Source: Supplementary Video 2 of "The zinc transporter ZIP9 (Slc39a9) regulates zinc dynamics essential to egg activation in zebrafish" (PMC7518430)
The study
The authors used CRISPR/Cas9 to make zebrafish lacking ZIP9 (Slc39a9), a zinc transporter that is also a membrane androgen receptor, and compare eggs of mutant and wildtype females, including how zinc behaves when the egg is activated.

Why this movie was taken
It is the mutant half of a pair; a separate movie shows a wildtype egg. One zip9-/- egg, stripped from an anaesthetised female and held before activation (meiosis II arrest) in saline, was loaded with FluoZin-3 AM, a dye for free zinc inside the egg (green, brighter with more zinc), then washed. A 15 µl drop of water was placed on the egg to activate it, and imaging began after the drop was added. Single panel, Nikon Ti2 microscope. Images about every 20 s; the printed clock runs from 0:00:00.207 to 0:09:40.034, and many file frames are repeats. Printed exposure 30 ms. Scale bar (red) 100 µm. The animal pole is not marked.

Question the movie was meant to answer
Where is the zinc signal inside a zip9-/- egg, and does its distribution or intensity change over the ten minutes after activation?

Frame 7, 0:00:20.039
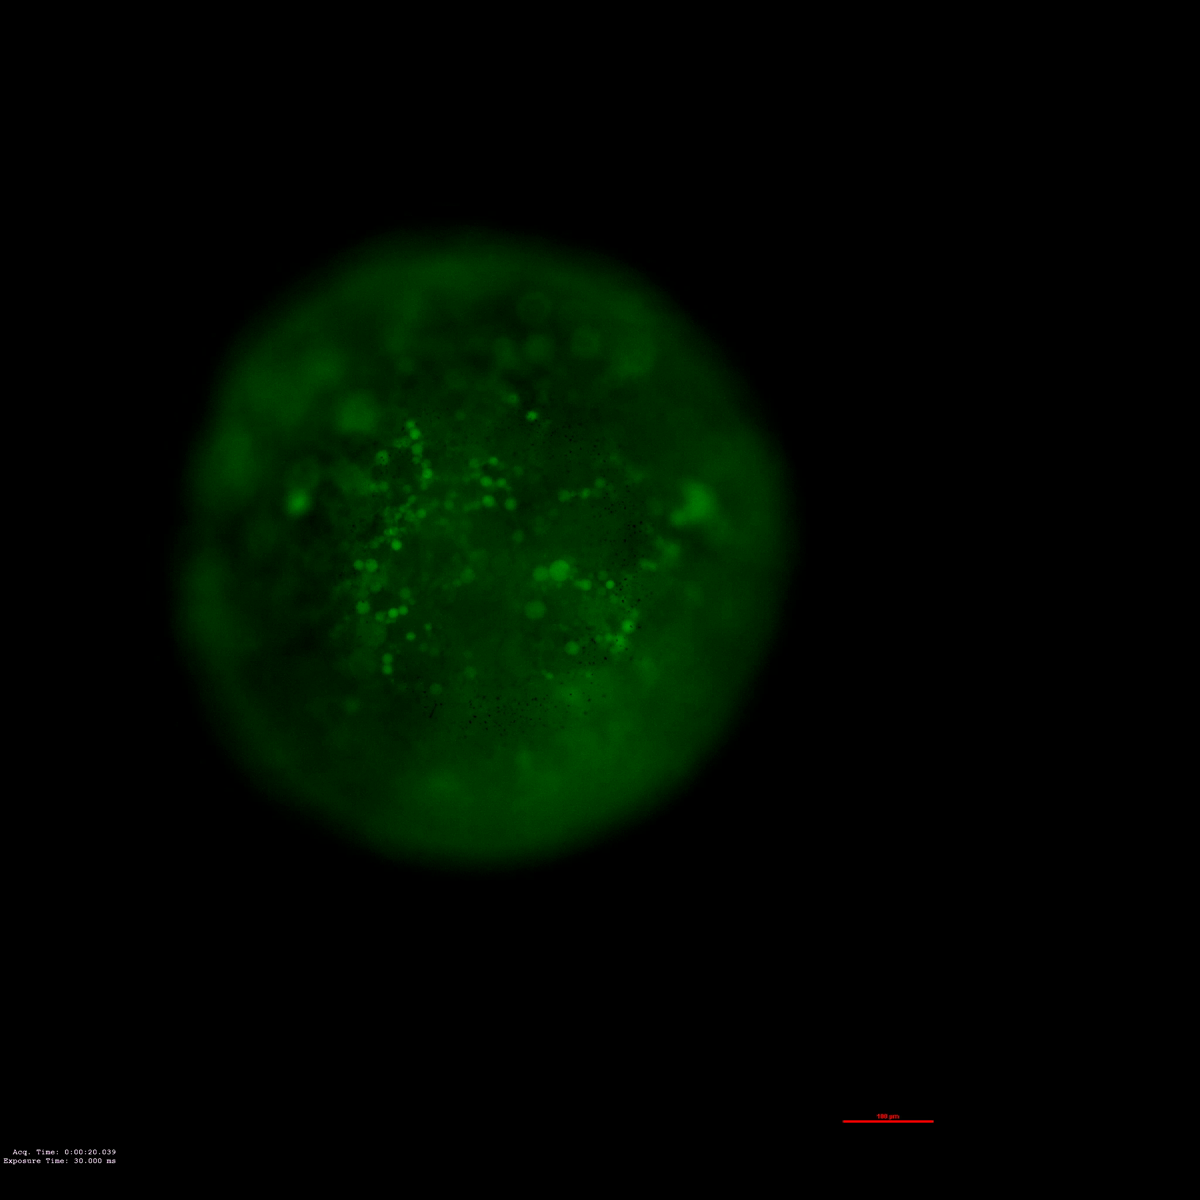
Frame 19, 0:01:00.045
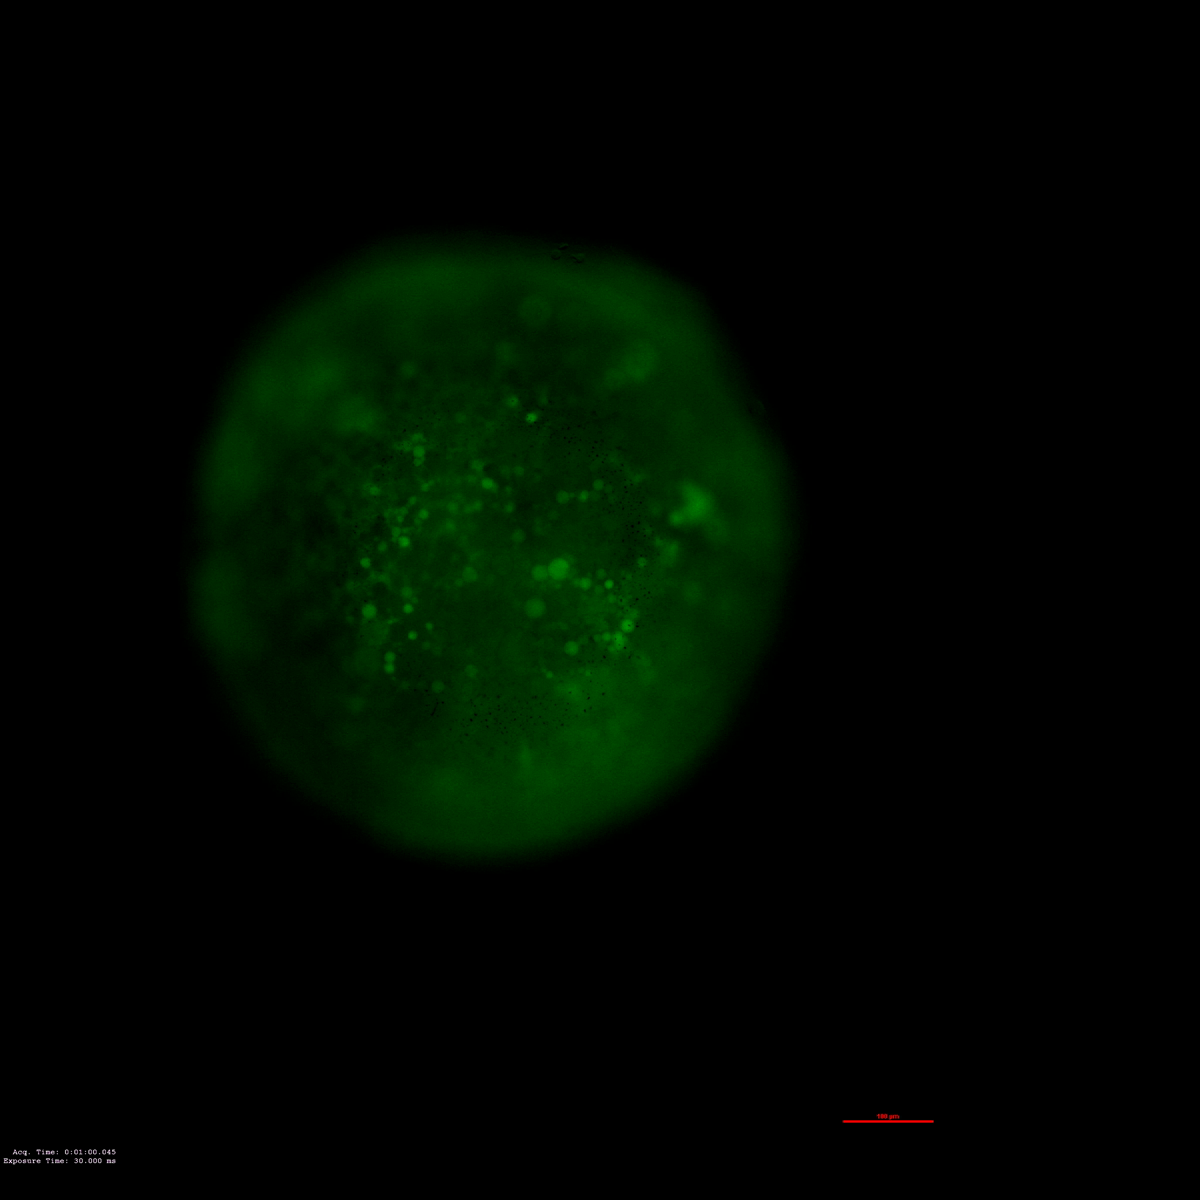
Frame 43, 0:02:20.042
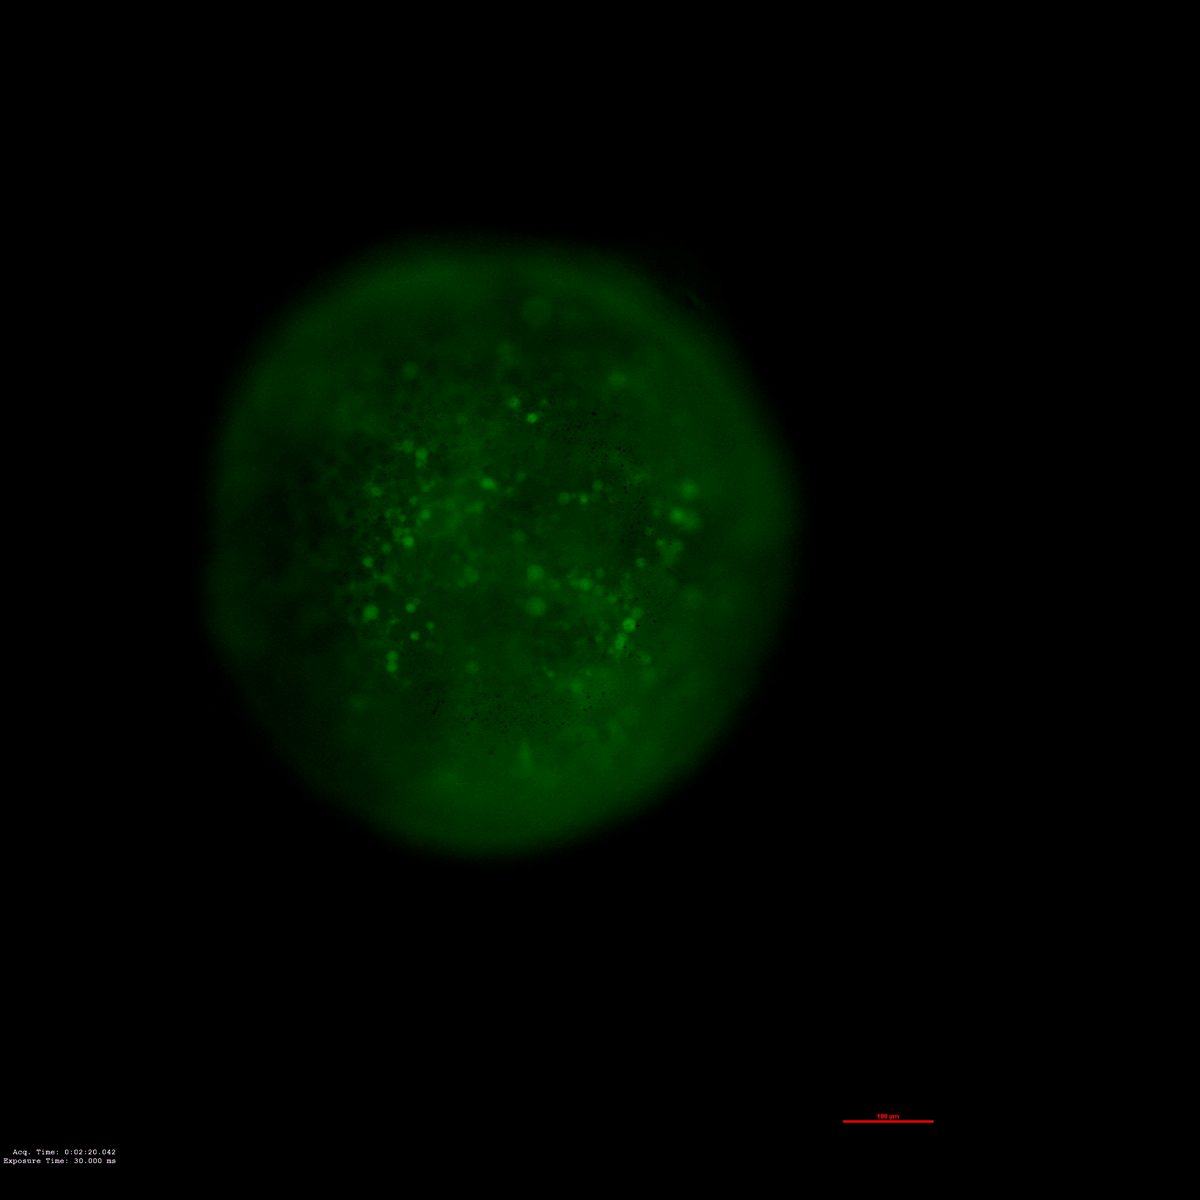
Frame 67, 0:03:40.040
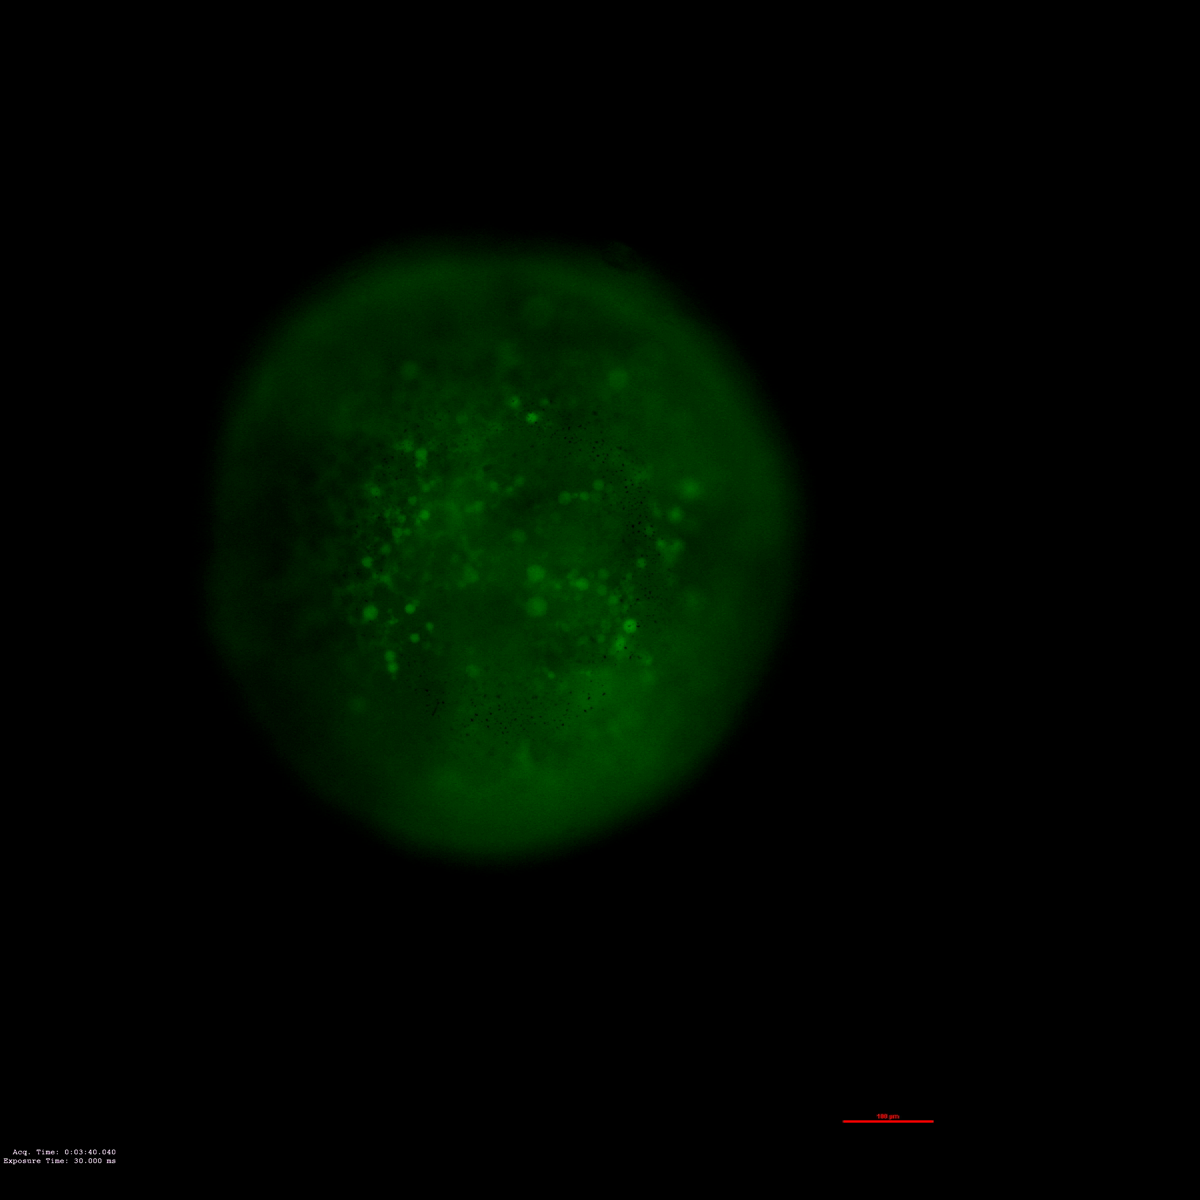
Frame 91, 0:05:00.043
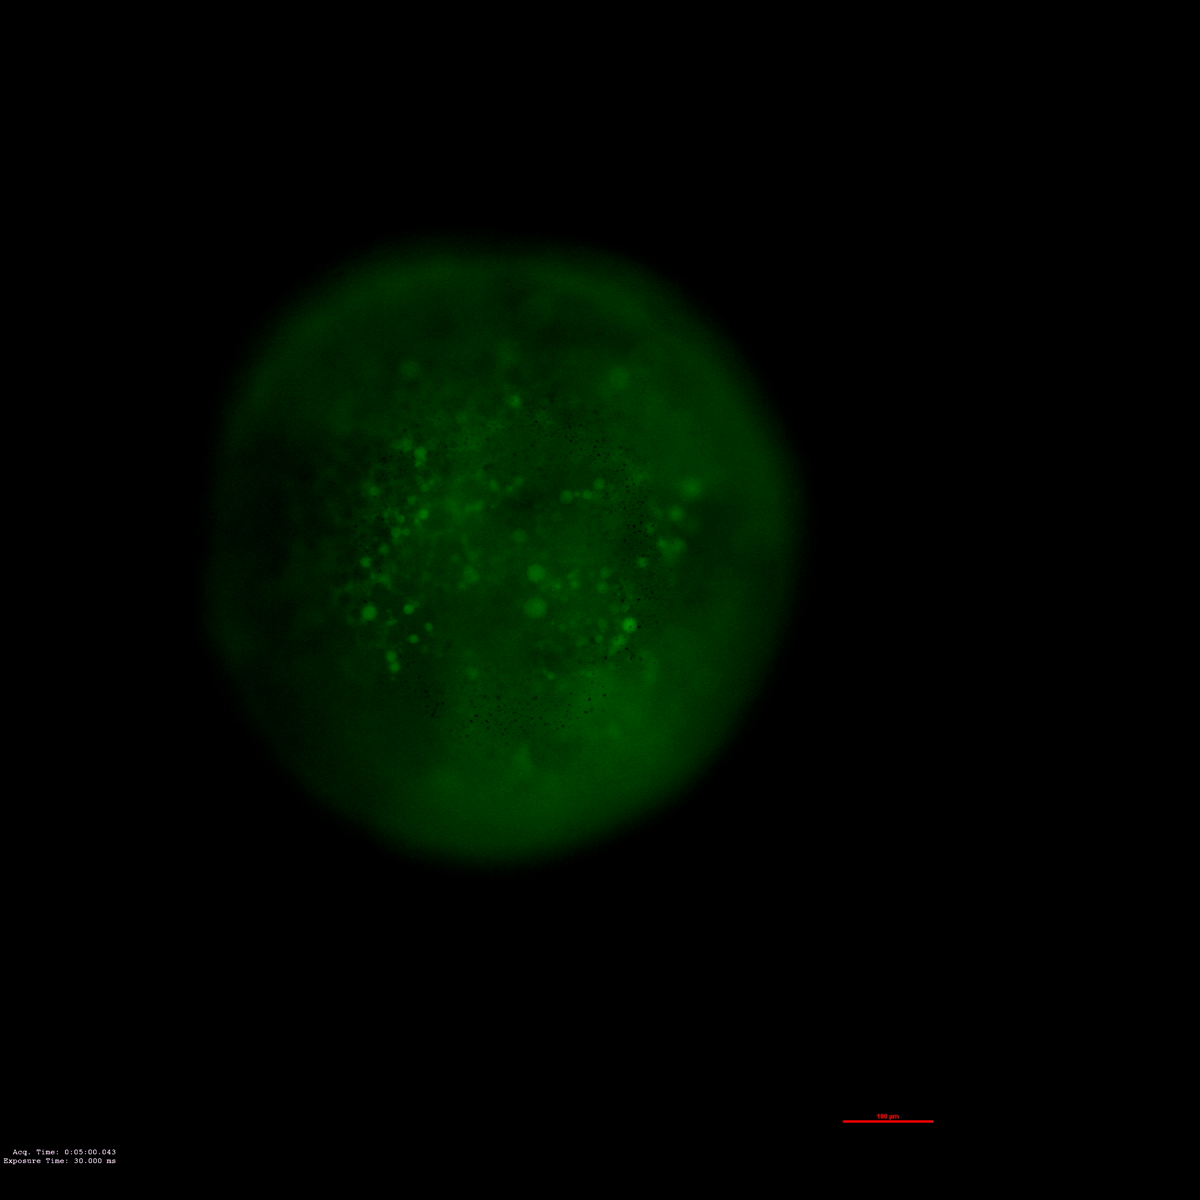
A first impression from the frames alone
A subset of zinc-bearing bodies resists discharge for the whole ten minutes. Seen: about half of the detectable bodies persist to 9:40. They include two broad round central bodies that look clearly larger and more evenly filled than the typical small bright ones. They stand out from their surroundings while the diffuse signal fades, which argues against simple bleaching. A bright body touching the upper one of this pair disappears by about 2:00 while the broad body stays. Inference: bodies side by side have different fates, so position relative to a wave is not enough. The retained ones may be a non-secretory zinc compartment, docking-incompetent granules or a sign of incomplete activation.

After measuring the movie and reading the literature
Some zinc-filled vesicles stay put after egg activation
In one zebrafish egg lacking the zinc transporter ZIP9, some zinc-filled bodies vanished abruptly after activation while others kept their signal for ten minutes; the one normal egg also kept some bodies, but these faded gradually.

First the limits: this is one mutant and one wildtype egg, with no granule marker and no chelator added after activation. Identity of the bodies, fusion as the cause of loss, and a role for ZIP9 are untested.

When a zebrafish egg meets water, cortical granules fuse with the surface and their contents lift the chorion. In this zip9-/- egg the first reader saw that many zinc-bearing bodies never discharge. That is there. Two broad central bodies, a short chain and several small bodies last to 9:40. The lower broad one stands about 29 grey levels above its surroundings at both ends. A bright body of similar size touching the upper one collapses at 2:00 and is gone by 2:20.

Among isolated bodies, 25 of 53 keep over 75% of their contrast, 25 of 53 fall below 25%, and 3 lie between; losses are abrupt. Of 30 random patches I could a check by eye, 7 kept and 8 lost, all matching the automatic class. Looser and stricter counts over all bodies put retention between 22% and 40%, so 'about half' is an upper bound. Size does not predict fate. Brightness may, weakly, and there is a slight left-right trend.

The wildtype egg also retains bodies (15-20% by position), so retention itself is not a mutant trait. Its bodies behave differently: 0 of 29 stay above 75%, most fading gradually. Rising haze, the lifting chorion and different exposure make that contrast suggestive only.

The best explanation is incomplete cortical granule exocytosis in an egg that failed to lift its chorion. A non-secretory zinc compartment or trapped dye remains possible: the chelator test was on unactivated wildtype eggs and left about 0.3 of the signal.

The paper reports vesicles 'reduced in number' and less zinc released; Fig. 5B visibly shows leftovers in this egg at 10 min. Figs 2, 3, 4, 5 and 7 and the supplement text give no retained fraction or single-vesicle fate. The nearest known result is souffle/spastizin, whose eggs retain granules and fail to lift the chorion; krang and others do likewise. What is left as new is a live view, in one egg of another mutant, of abrupt loss beside stable retention. Lectin co-labelling and post-activation chelation in several eggs per genotype at matched exposure would settle it.

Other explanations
1. A separate non-secretory compartment, or dye trapped in organelles after 2-4 h at 37 °C in 50 µM dye: about 25%. For: retained bodies are stable; both eggs keep some; with 50 µM TPEN about 0.3 of the signal, and faint bodies, remain in unactivated wildtype eggs. Against: kept and lost bodies share a median diameter of 11.1 µm, and most signal is TPEN-sensitive.
2. Slow or staggered normal release as the whole account: about 10%. Kept mutant bodies hardly change over ten minutes.
3. Focus, bleaching or display as the cause of differing fates: about 5%. These cannot remove one body within 40 s beside a stable one, and the lower broad body keeps its profile. Focus or display does jump slightly at frame 121, so some late losses may be affected.
4. A damaged or over-incubated egg: overlaps the main explanation; cannot be excluded with one egg.
Mutant-wildtype difference in fading: only suggestive. Bleaching alone is unlikely for wildtype: exposure 9 ms there (30 ms mutant), debris does not dim, and vehicle-treated unactivated eggs keep about 0.8 of signal at 15 min. But background haze rises to 1.15 and the chorion lifts, both of which lower contrast.

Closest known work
Nearest: PMC4072560 (opened by passages), zebrafish souffle/spastizin: mutant eggs still contain numerous cortical granules after activation and do not lift the chorion; wildtype keeps a few in the inner cytoplasm. Same: failed chorion lift with retained granules. Differs: another gene, lectin staining, no zinc imaging. Left as new: live single-body traces in one zip9-/- egg showing abrupt loss beside stable retention.
PMC11302925 (opened by passages): p33bjta, poached, over easy and krang mutants keep granules at 20-30 min; wildtype keeps few. Other genes, lectin-stained fixed eggs.
PMC11821946 (opened by passages, review): collects these mutants.
PMC7518430 (source, opened): vesicles reduced in number, less zinc released.
PMC10284390 (abstract opening only): gain of exocytosis-competent granules at the zebrafish oocyte surface.
PMC4817151 (abstract only): some beta-cell granules under the membrane resist calcium-triggered release.

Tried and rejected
Retention unique to the mutant: rejected by the wildtype movie.
Size predicts retention: rejected. Among bodies of 17 µm or more from 20 s, 8 kept and 11 lost; the rest, 45 kept and 49 lost.
Initial contrast: kept bodies start dimmer from the first frame (p 0.0009), not clearly so from 20 s (p 0.075); p 0.048 by group but rho -0.05 in the first pass. Brighter bodies may discharge more readily; unresolved.
Clustering of fates: nearest-neighbour p 0.21 in the mutant; close pairs slightly more alike than chance (39% vs 47% discordant from the first frame), not tested. Weak left-right trend (rho 0.21, p 0.02, uncorrected), which goes mildly against fate being independent of position.
Tracker failures: upper broad body and its bright neighbour in the early tracks, judged from profiles instead. A check stopped on an error and its local-maximum null, which gave only 19% above null, was dropped because it picks up real faint bodies. A check stopped after its montage.

